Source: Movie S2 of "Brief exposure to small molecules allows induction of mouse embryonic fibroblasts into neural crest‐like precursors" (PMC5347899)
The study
The authors expose mouse embryonic fibroblasts (MEFs) to small-molecule cocktails, without viral gene transfer, and test whether and how the cells change identity. The treatment is one cocktail (VPA, CHIR99021, 616452, forskolin, tranylcypromine) for 2 days, a second (VPA, dorsomorphin, SB431542, forskolin, tranylcypromine) for 1 day, then neuronal differentiation medium.

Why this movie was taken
It is part of a functional test of the treated cells; a companion movie shows the control sample. Cells at day 21 are loaded with the calcium indicator dye fluo-4 (green, brighter when intracellular calcium rises) and imaged with an EM CCD camera. The methods describe imaging in Ringer's solution, with high-potassium solution used for stimulation; no stimulation is mentioned for this movie. Single panel, no printed clock or scale bar. The caption says 100 s at 2 frames per second, but the file has 300 frames, so the exact time per frame is uncertain. Scale not stated.

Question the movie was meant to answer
Does intracellular calcium change over time in the chemically treated cells, and if so, in which cells and with what time course?

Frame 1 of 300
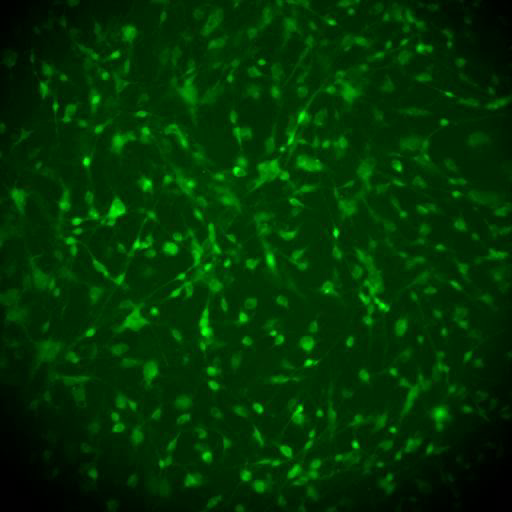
These mouse embryonic fibroblasts, 21 days after the start of the chemical cocktails, now form a mixed culture whose calcium handling is about to be tested. Many cells have small, compact bodies, some drawn out into one or two thin processes that run past or toward neighbours. Others stay broad and many-cornered, as incompletely converted or unconverted fibroblasts might. Shape alone cannot assign identity, since fibroblasts can also become spindly.

In cells generally, pumps and exchangers hold resting cytosolic calcium near 100 nM, far below the level outside. In neurons, depolarization opens voltage-gated calcium channels, so firing produces a fast rise and a slower decay as calcium is cleared. Fibroblasts and glia can also raise calcium, typically more slowly, by IP3-driven release from stores; slowness does not exclude neurons, because striatal neurons as well as astrocytes show spontaneous store-driven rises lasting tens of seconds (PMC3893197). With no stimulus mentioned, the movie probably asks whether calcium changes spontaneously.

At this moment only cells that took up and kept fluo-4 can be seen, and these are probably intact. Some compact bodies are much brighter than the flat cells, but fluo-4 brightness also follows dye load and cell thickness. One frame therefore cannot tell a cell already high in calcium from one that simply holds more dye.

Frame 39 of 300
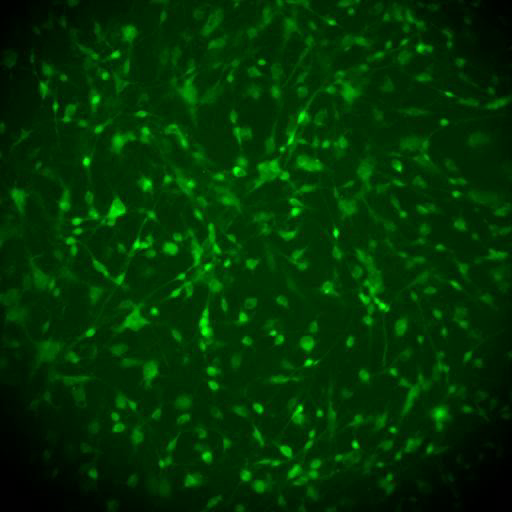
Calcium is changing sharply in a few individual cells while most of the culture stays near its starting level. A spindle-shaped cell near the centre starts with bright fluo-4 and dims from the first frames, losing half of its excess by about frame 15 and nearly merging with the background by about frame 36. Its neighbours keep their brightness, so bleaching cannot explain the loss. Probably pumps and exchangers are clearing a rise that began before recording, though dye leaking from a damaged cell would look similar unless it brightens again.

A small compact cell above it gains signal slowly from about frame 16, then jumps between frames 33 and 39. A slow foot followed by a steep rise could be calcium building up until channels or store release take over, but the movie does not show which. Only slight gains appear elsewhere, in scattered small cells.

The spindle cell falls while the compact cell climbs, with no rise travelling between them, which suggests cell-autonomous activity rather than a shared wave. The decline, roughly 10 to 15 seconds at the approximate frame rate, could follow a burst of firing or store release, so it does not yet identify neurons.

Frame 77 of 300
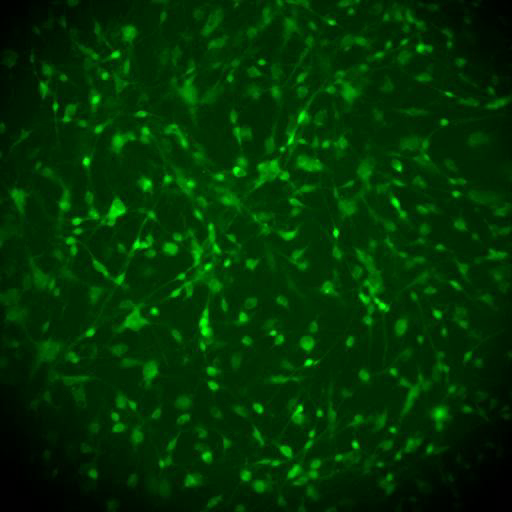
More cells now raise calcium, and several rises overlap. The compact cell near the centre peaks at about frame 44, begins to fall after about frame 52 and has lost most of its rise by frame 77. This rise and return fit a reversible calcium transient, with pumps and exchangers probably restoring rest, better than dye leaking from a damaged cell.

As it recovers, a slender cell to its right brightens steeply between about frames 52 and 64, peaks near frame 67 and is still high at frame 77. A small cell above the long bundle and a compact cell at the lower right climb within about the same 15 frames, and another cell below the slender one gains briefly. Their onsets are close, but the cells lie far apart with steady neighbours between, so loose coordination and chance are both possible and a spreading wave is not seen.

Nearer the centre, a small cell and its thin process brighten between about frames 43 and 52, so the signal there includes a process as well as a body. The crescent-shaped cell close to that process starts a slight, slow rise from about frame 50, a hint of influence but no proof.

The plateaus last several seconds, longer than expected for one action potential. Repetitive firing could sustain calcium entry, but store release could too, so neuronal identity remains unproven.

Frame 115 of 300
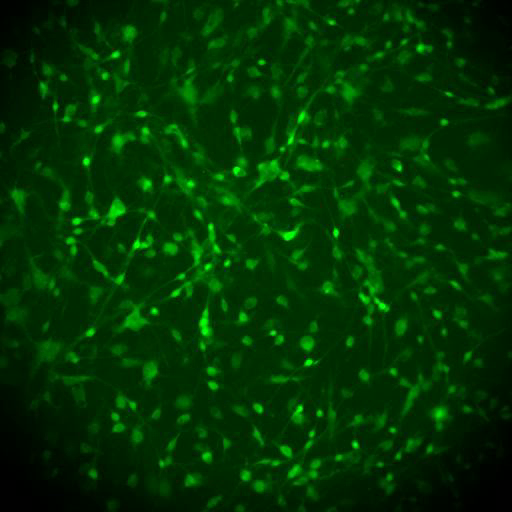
A crescent-shaped cell near the centre makes the main new calcium rise while the slender cell to its upper right has only partly recovered. The slender cell falls from its peak until about frame 96, then levels off with more than half of its rise remaining through frame 115. A fast first fall followed by a plateau suggests that clearance is being balanced by continued entry or release. The small cell above the long bundle loses most of its rise, while a cell near the left edge rises to about frame 91 and then declines.

The crescent cell had been creeping upward; it climbs steeply from about frame 90 to 109 and is still high at frame 115, with its tapered ends brightening along with the body. This climb takes several seconds at the approximate frame rate, slower than a single action potential would produce. Repeated firing could build calcium up this way, but so could IP3-driven store release, which fibroblasts and glia also use.

Between the crescent and slender cells, a compact cell stays bright throughout, and most neighbours hold steady. The sequence therefore gives no clear sign of transmission from one cell to the next.

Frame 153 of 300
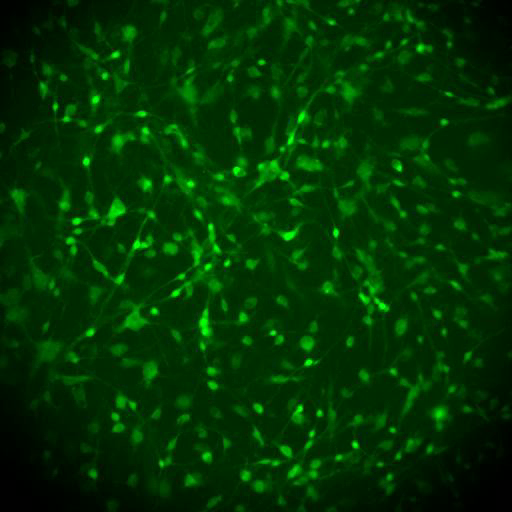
Two cells near the centre clear long calcium elevations while a slower rise begins elsewhere. In the crescent-shaped cell fluo-4 stays high to about frame 128, then eases down, and at frame 153 the cell remains brighter than most neighbours. Its brightest part exceeds the display range, so its edge gives the better time course. Its elevation has outlasted frame 109 by more than 40 frames, roughly 15 to 20 seconds given the uncertain rate. One action potential would not sustain that. Continued calcium entry during repeated firing could, but prolonged store release with slow pumping would fit as well.

The slender cell to its upper right resumes its decline after about frame 128 and has lost over two thirds of its rise, so this too is a reversible transient rather than lasting overload.

Just to the crescent's upper left, a broader cell gains a little fluo-4 signal, too little to count as transmission. A compact cell in the lower left starts a gradual climb at about frame 115, and many small, process-bearing cells brighten slightly while broad cells mostly do not. Their steady brightness before this may reflect dye load or thickness, but the shared upward drift could be a slow calcium increase or a dye or focus change.

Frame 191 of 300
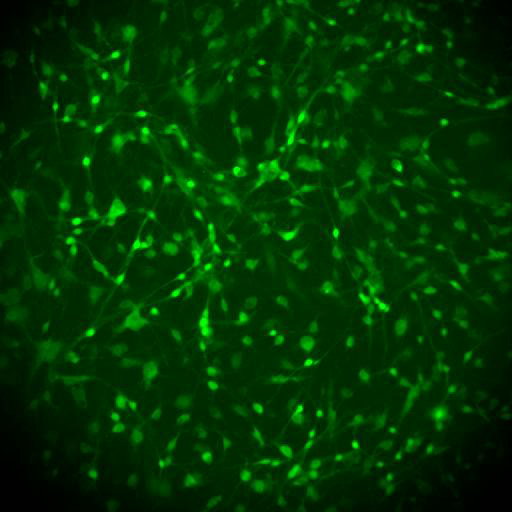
A slender cell in the bundle of elongated cells and processes above the centre makes a clear calcium transient. It lies alongside a cell that was already bright, begins to brighten by about frame 155, climbs steeply after about frame 172 and roughly doubles its signal by a peak near frame 188. At frame 191 it is still close to that peak. Its closest bundle neighbours change little, so contact within the bundle does not visibly spread the rise. A climb over more than 30 frames could reflect calcium entry during repeated firing or release from stores.

It is not the only active cell. A cell toward the lower right rises over about frames 155 to 190, the lower-left compact cell keeps climbing in small steps, and many small cells continue to drift upward. These changes are scattered and have no common front.

The slender cell right of the centre has returned almost to its starting level, and the crescent-shaped cell has lost about half of its rise at its edge, although its body remains bright more than 80 frames after its climb. So slow a recovery fits poorly with a brief burst of firing, and probably means continued entry, continued release or weak clearance.

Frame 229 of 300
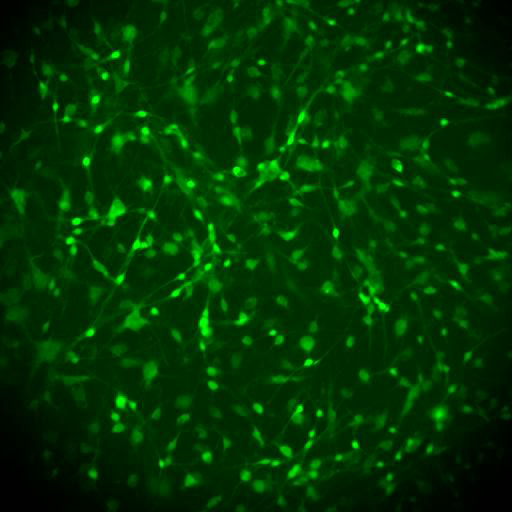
Earlier calcium rises are being cleared while the compact cell in the lower left enters the steep part of its own. The slender cell in the bundle above the centre falls from just after frame 191 and is barely distinguishable by frame 229, although the bright cell beside it stays bright. Its rise was therefore a reversible transient, probably ended by pumps and exchangers once entry or release stopped. The crescent-shaped cell also dims clearly at last, so its very long elevation was slow recovery rather than permanent overload.

The lower-left cell, which had been creeping up since about frame 115, accelerates at about frames 197 to 209 and keeps rising to frame 229. The small cell touching it drifts upward steadily without a matching step. Another compact cell below the centre brightens between about frames 210 and 229, including its short side extension. These again suggest cell-autonomous activity without visible spread.

The spindle-shaped cell that began the recording bright regains a small signal, strongest near frame 223. That shows it still holds responsive dye, which weakens dye leakage as the reason for its first fall. Durations differ widely between cells; with no stimulus or blocker, the movie cannot say which cells are neurons.

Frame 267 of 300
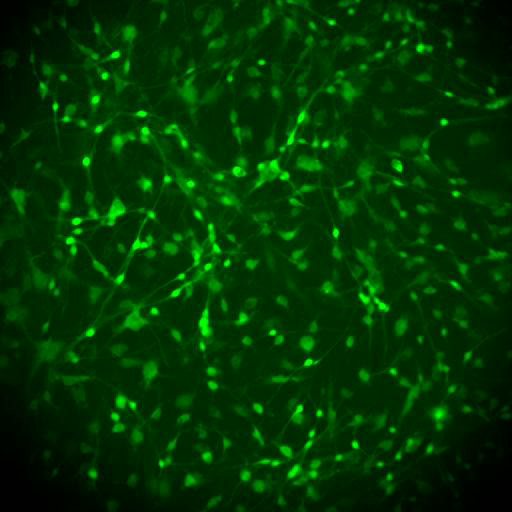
The compact cell in the lower left begins clearing its calcium rise while a slow upward drift continues in many small cells. Its fluo-4 signal stays high to about frame 242, then eases down, and about a third of the rise is gone by frame 267. The rise was therefore reversible, and its slow build-up and slow fall, spread over well over 100 frames, are too long for one action potential, though trains of them or prolonged store release could produce it. The small cell touching it goes on brightening gradually, showing no fall with its neighbour.

The compact cell below the centre also recovers, and the crescent-shaped cell levels off after a further loss, with its body still somewhat brighter than before its climb.

New rises are mostly gradual. A small cell near the upper left edge and another near the right edge climb through the interval, and many process-bearing cells gain signal while broad cells mostly hold steady. The gradual gains could mean that resting calcium is creeping up, perhaps under illumination, or that more dye is becoming active. Cells without a rise are not necessarily non-neuronal: they may simply not be firing without stimulation.

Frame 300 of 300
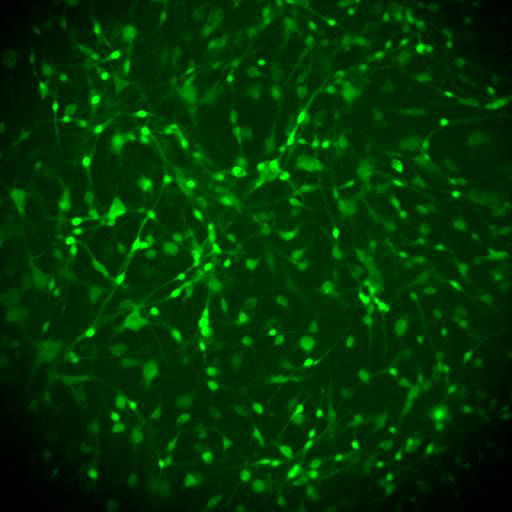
Several cells raise their calcium as the compact cell in the lower left continues to recover. A small elongated cell below and left of the centre, just beyond the broad, many-cornered cell, brightens sharply between about frames 270 and 283 and keeps gaining to the end. The broad cell changes little, so there is again no visible spread. A small cell near the upper left edge climbs too, together with its process. The slender cell right of the centre, which had recovered from its first transient, starts a second rise by about frame 275. A repeated rise in one cell fits a working cycle of entry or release and clearance better than damage. The recording stops before these rises can be shown to reverse. The lower-left cell has now lost about 60 percent of its rise.

Across the movie, calcium does change without mentioned stimulation: a few percent of cells show clear reversible transients lasting many seconds, several often overlapping, and many small cells drift upward. The cells therefore show working calcium entry or release and clearance, but no culture-wide synchronized activity. Whether voltage-gated channels are responsible would need high-potassium stimulation, channel blockers or electrical recording. Striatal neurons and astrocytes can both make slow rises when action potentials are blocked (PMC3893197), so slow timing alone decides neither way.

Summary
The treated MEFs at day 21 form a mixed culture of compact, process-bearing cells and broad, many-cornered cells. Resting calcium in such cells is normally held low by pumps and exchangers; entry through membrane channels or release from stores raises it, and fluo-4 reports the rise. At 0.33–0.5 s per frame, the recording covers about 100–150 s; the companion control has 200 frames, exactly 100 s at 2 frames per second, so 150 s is perhaps likelier here.

A central spindle-shaped cell starts high, falls to background by about frame 36 and shows a small second rise near frame 223. A compact cell above it jumps at frames 33–39 and recovers after frame 52. A slender cell to its right rises at frames 52–64, levels off part-way down, returns near rest only by about frame 190 and rises again from about frame 275. Several other cells climb at about frames 52–70. A crescent-shaped cell creeps up from about frame 50, climbs steeply at frames 90–109 and is near its starting level at its edge by about frame 242. A bundled cell rises from about frame 155, peaks near 188 and recovers by about 229. A lower-left compact cell climbs from about frame 115, steepens at 197–209, peaks near 240 and is partly recovered at the end. Most cells show no large transient, and no wave or culture-wide synchrony is visible.

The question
The movie answers partly. Intracellular calcium does change, without any mentioned stimulation. Clear reversible transients occur in roughly 15 of about 425 cells, mostly compact, slender or crescent-shaped. Frames 1 and 39 show the spindle-shaped cell's fall, frames 77, 153 and 191 the slender cell's recovery, frames 77, 115 and 229 the crescent cell's rise and decline, and frames 191, 229 and 300 the lower-left cell's rise and partial recovery. Steep rises take a few frames to several seconds, and elevations last roughly 10 seconds to over half a minute, longest in the slender, crescent and lower-left cells. Reversal, and second rises in two cells, argue against simple dye leakage. The companion control shows no comparable transient among about 100 cells, but its cells look larger and fewer, so it is not a matched field. The movie cannot separate voltage-gated entry from store release or identify neurons, and one control recording does not prove that treatment caused the activity.

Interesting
First, about 40 percent of cells grow progressively brighter, two thirds of the smaller ones but about one in eight of the largest, and their thin processes become clearer; very few control cells do this. Calcium may be creeping up in process-bearing cells, perhaps through light stress, or more dye may be becoming active. Focus drift alone fits poorly, since the total signal of the strongest risers grows about 1.5-fold with little narrowing, but it may contribute. I am confident of the change but not its cause; a ratiometric or calcium-insensitive dye and lower illumination would test it.

Second, the slender and crescent cells stay raised far longer than the compact cell between them. This may reflect different cell types, continued entry or release, or weak clearance. In striatum, neurons as well as astrocytes make store-driven rises lasting tens of seconds even when action potentials are blocked (PMC3893197), so duration alone does not mark a cell as non-neuronal. The difference is clear, the explanation speculative; staining the same cells for neuronal, glial and fibroblast markers, with thapsigargin or channel blockers, would help.

Third, the bundled and lower-left cells make steep rises without a matching step in touching neighbours, although the lower-left cell's neighbour drifts upward throughout. Functional coupling may be immature, though small responses could be missed, and the near-coincident rises around frames 52–70 leave loose coordination open. I am moderately sure; paired recording or single-cell stimulation would test it.

